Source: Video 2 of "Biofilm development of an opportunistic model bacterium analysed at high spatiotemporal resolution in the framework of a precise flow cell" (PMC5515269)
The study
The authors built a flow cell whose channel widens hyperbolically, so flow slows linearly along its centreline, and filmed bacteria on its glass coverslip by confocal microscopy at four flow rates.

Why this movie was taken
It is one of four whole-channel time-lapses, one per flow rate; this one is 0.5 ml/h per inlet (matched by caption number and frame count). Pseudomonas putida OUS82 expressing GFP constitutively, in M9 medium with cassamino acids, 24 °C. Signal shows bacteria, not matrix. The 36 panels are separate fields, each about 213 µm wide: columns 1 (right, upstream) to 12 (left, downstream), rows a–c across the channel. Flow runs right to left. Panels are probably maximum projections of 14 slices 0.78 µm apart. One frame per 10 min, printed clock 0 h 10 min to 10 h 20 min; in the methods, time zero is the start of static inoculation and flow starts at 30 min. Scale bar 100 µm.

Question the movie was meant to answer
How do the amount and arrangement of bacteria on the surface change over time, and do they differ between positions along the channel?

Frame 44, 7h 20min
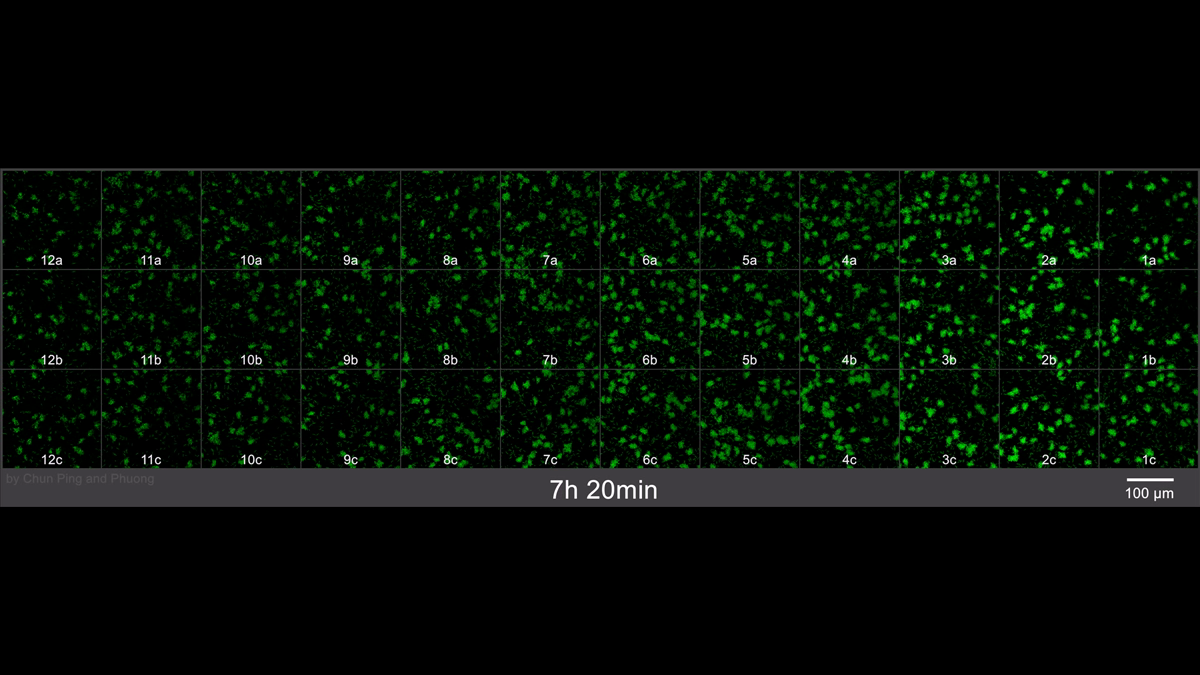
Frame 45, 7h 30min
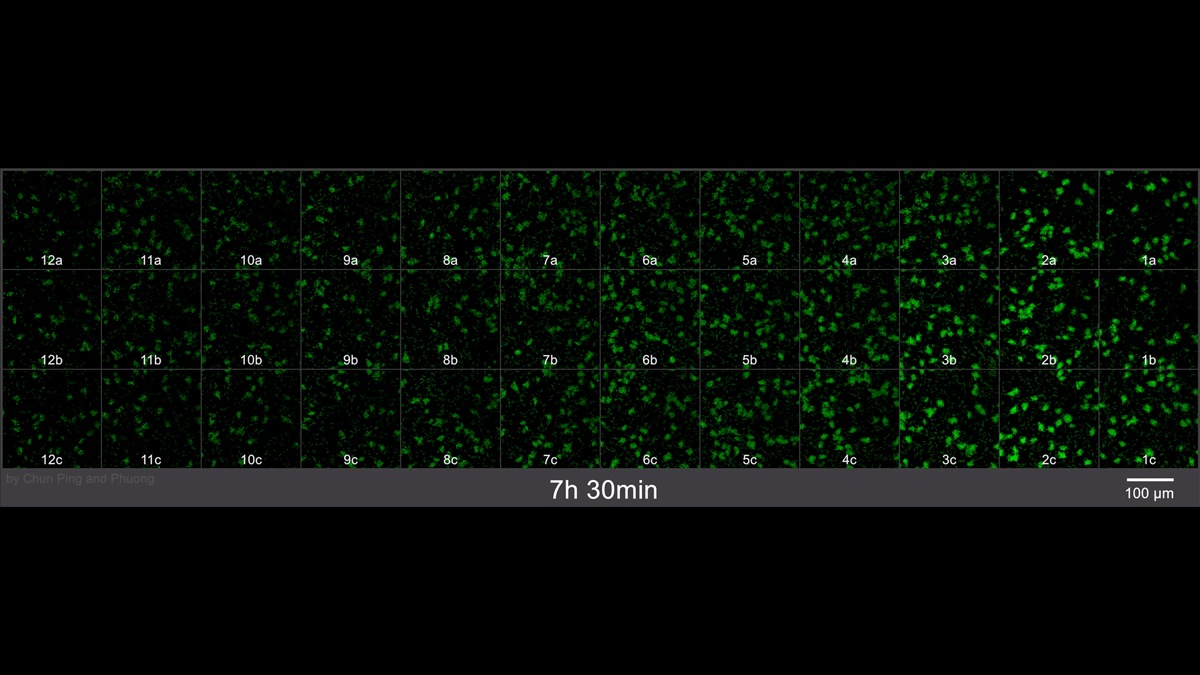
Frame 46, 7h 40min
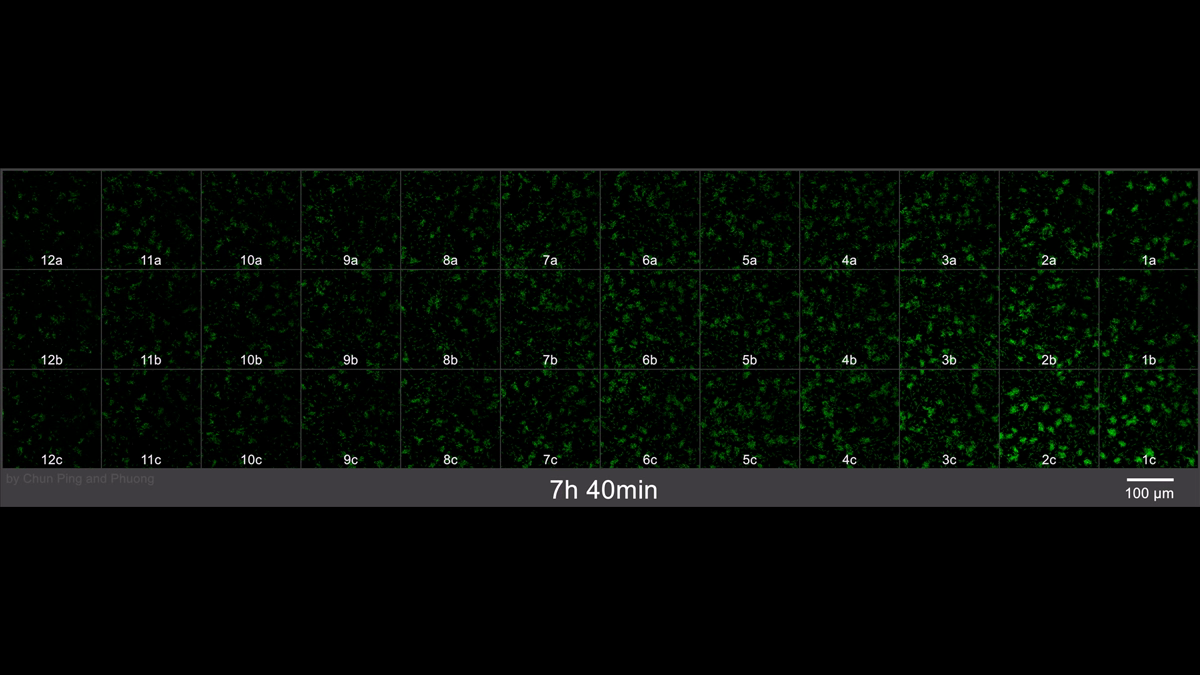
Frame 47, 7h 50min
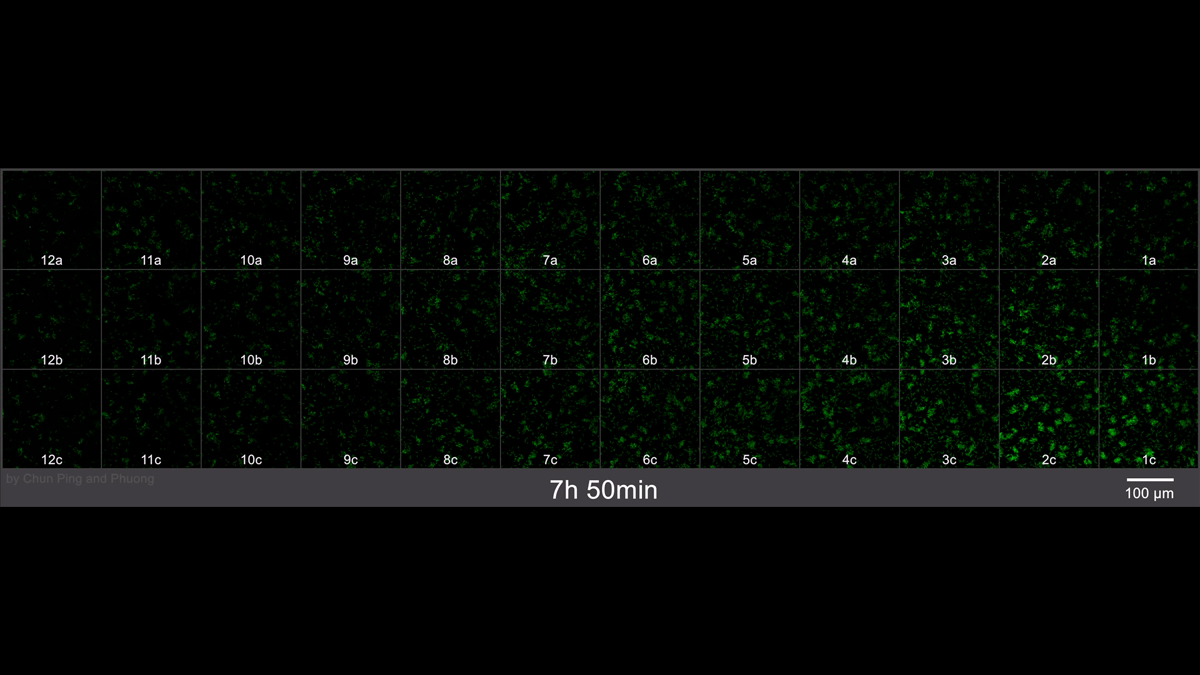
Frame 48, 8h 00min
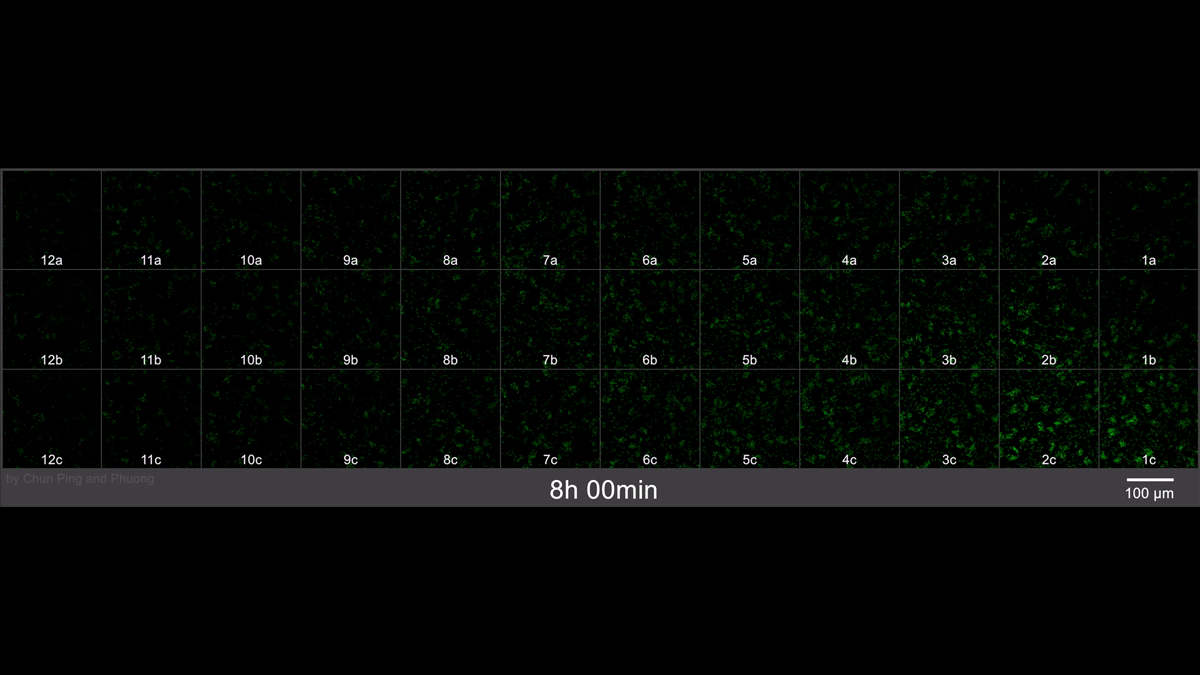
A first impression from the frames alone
Opening of microcolonies travels up the channel against the flow, with a sharp edge. Seen: groups fray first downstream, reach about column 7 by 7h 20min, columns 5-4 by 7h 30min and rows a and b of column 1 by 7h 40min. At 7h 30min the large upper-left group of 3a is in pieces while other groups in the same field, within about 200 µm, are compact. Inference: supply or signal should change gradually over such a distance, so a sharp transition suggests a steep threshold in each colony, perhaps cyclic-di-GMP with LapG, crossed as a gradient moves. Colony-to-colony variation, including local crowding, could also give a ragged edge.

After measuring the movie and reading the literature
Biofilm break-up moves upstream, without a sharp edge
Bacterial clumps in this channel do start to fall apart downstream first, as the authors already report, but the boundary is spread over millimetres, and within one field of view the bigger and more crowded clumps tend to dim and open a few minutes before the small ones.

The tests this claim most needs, finer time and space sampling and a chemical readout, cannot be run on this movie.

Clumps of Pseudomonas putida on the glass do loosen first near the outlet, and this moves toward the inlet. Brightness peaks at frames 41-42 in column 12 and 44-45 in column 1. The authors state this and plot it, so the front is not new.

The movie exaggerates the delay. Table 1 implies that column 12 was imaged last, about 8 min after column 1 under the same clock. With that offset my peaks give 431.5±5.8 min where the paper prints 432±6, and a delay of 21.8 min rather than 30, as in Figure 6b.

The sharp edge is not supported. Columns are mostly about 1 mm apart. The change from mostly opened to mostly closed clumps spans 7.8, 1.8, 6.0 and 7.8 mm in the four row-frames where it can be measured. The 1.8 mm case, row a at 7 h 30 min, is probably what the first reader saw. Loss in a field takes about 40 min, longer than the front's transit. The slowest flow has a steeper front, 1.6-3.0 mm.

The contrast in field 3a is real: its large, crowded upper-left clumps are among the first in a spread of about 14 min. Generally, larger clumps go first in 35 of 35 usable panels here and 104 of 108 in the other three movies. Synchronous controls scored the same way give no size effect, and blurring gives the opposite sign. One control counts against a simple reading: if dimming is made synchronous only from each panel's peak, much of the ordering remains in three movies, because large clumps have already stopped brightening. Earlier opening and an earlier growth or thickness plateau are therefore not fully separated; a texture score agrees but more weakly, 29 of 36 panels. Position across the channel also matters: row c lags row a by 12-17 min at columns 1-3, reversed at 4.0 ml/h.

My explanation is a shallow gradient along the channel with local consumption or accumulation on top. Its chemistry is inference. Starvation acting through c-di-GMP and LapG is known in P. putida and could be the machinery, but an unresolved edge gives no evidence for a steep switch in each colony.

What remains as a lead is size-ordered opening within fields, not found in the source text or in searches. Videos 7-9, which follow clusters at one position, were not opened. One-minute imaging with oxygen sensing, comparing isolated and crowded clumps of equal size, would test it.

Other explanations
1) Steep per-colony switch (c-di-GMP/LapG) crossed by a moving gradient. For: the median colony drops from 80 to 30% in 24 min; the pathway is established in P. putida; row a at frame 45 and 3 of 18 row-frames at 0.1 ml/h are steep. Against: no sub-millimetre edge can be resolved with columns about 1 mm apart and 10 min frames, so the pattern is no evidence for a switch. Not excluded; about 0.25.
2) Scan order: adds about 8 of the 20-30 apparent minutes; cannot make the 56 min corrected delay at 0.1 ml/h. Contributor.
3) Focus or drift: no jump over 0.9 px near the peak except 12c; texture changes too. About 0.03.
4) Different inlet streams: could give the row a-c offset here, up to 19 min at 1.5 ml/h, and the reversed 22-39 min at columns 1-7 at 4.0 ml/h. Untested; about 0.5.
5) Size order reflects a thickness or growth plateau in large colonies rather than earlier opening: the peak-frozen null supports a share of this; the texture score, which is not a brightness threshold, still leans the same way in 28-29 panels per movie. About 0.3.

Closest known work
PMC5515269 (source, opened in full): same front, direction, flow dependence and a metabolite hypothesis; what is left is the order among colonies within a field.
PMC5741744 (opened, passages): starvation of P. putida biofilm triggers BifA, c-di-GMP hydrolysis, LapG and LapA release; same species and pathway, no front or colony order in the passages read. It cites Gjermansen 2005 and 2010 on starvation-induced dispersion (not opened).
PMC10617509 (opened, passages): respiratory inhibition disperses P. aeruginosa through c-di-GMP, partly LapGD; supports starvation-like triggers, no size order in the passages read.
PMC3032545 (abstract only): LapD control of LapA in P. fluorescens.
Searches for front-like or size-ordered dispersal found nothing closer among open papers.

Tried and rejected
Repeated frames: none. Drift: only 12c, frame 40; that panel gave a false early opening and inflated the row-c slope in checks, so it was removed in a check. Downstream-first gradient inside fields: absent at 0.5 ml/h, and reversed at 4.0 ml/h (-1.14±0.36 min per 100 µm), which is against any local front. Positive control: the colony score recovers the 0.1 ml/h front, 98% of variance between panels. Panel biomass after distance: rho -0.36, p 0.03 in this movie, not significant in the others. Size-order null frozen at panel peak: came out non-zero, reported above. Half-loss at 4.0 ml/h is affected by slow decay, so its front value is unreliable.

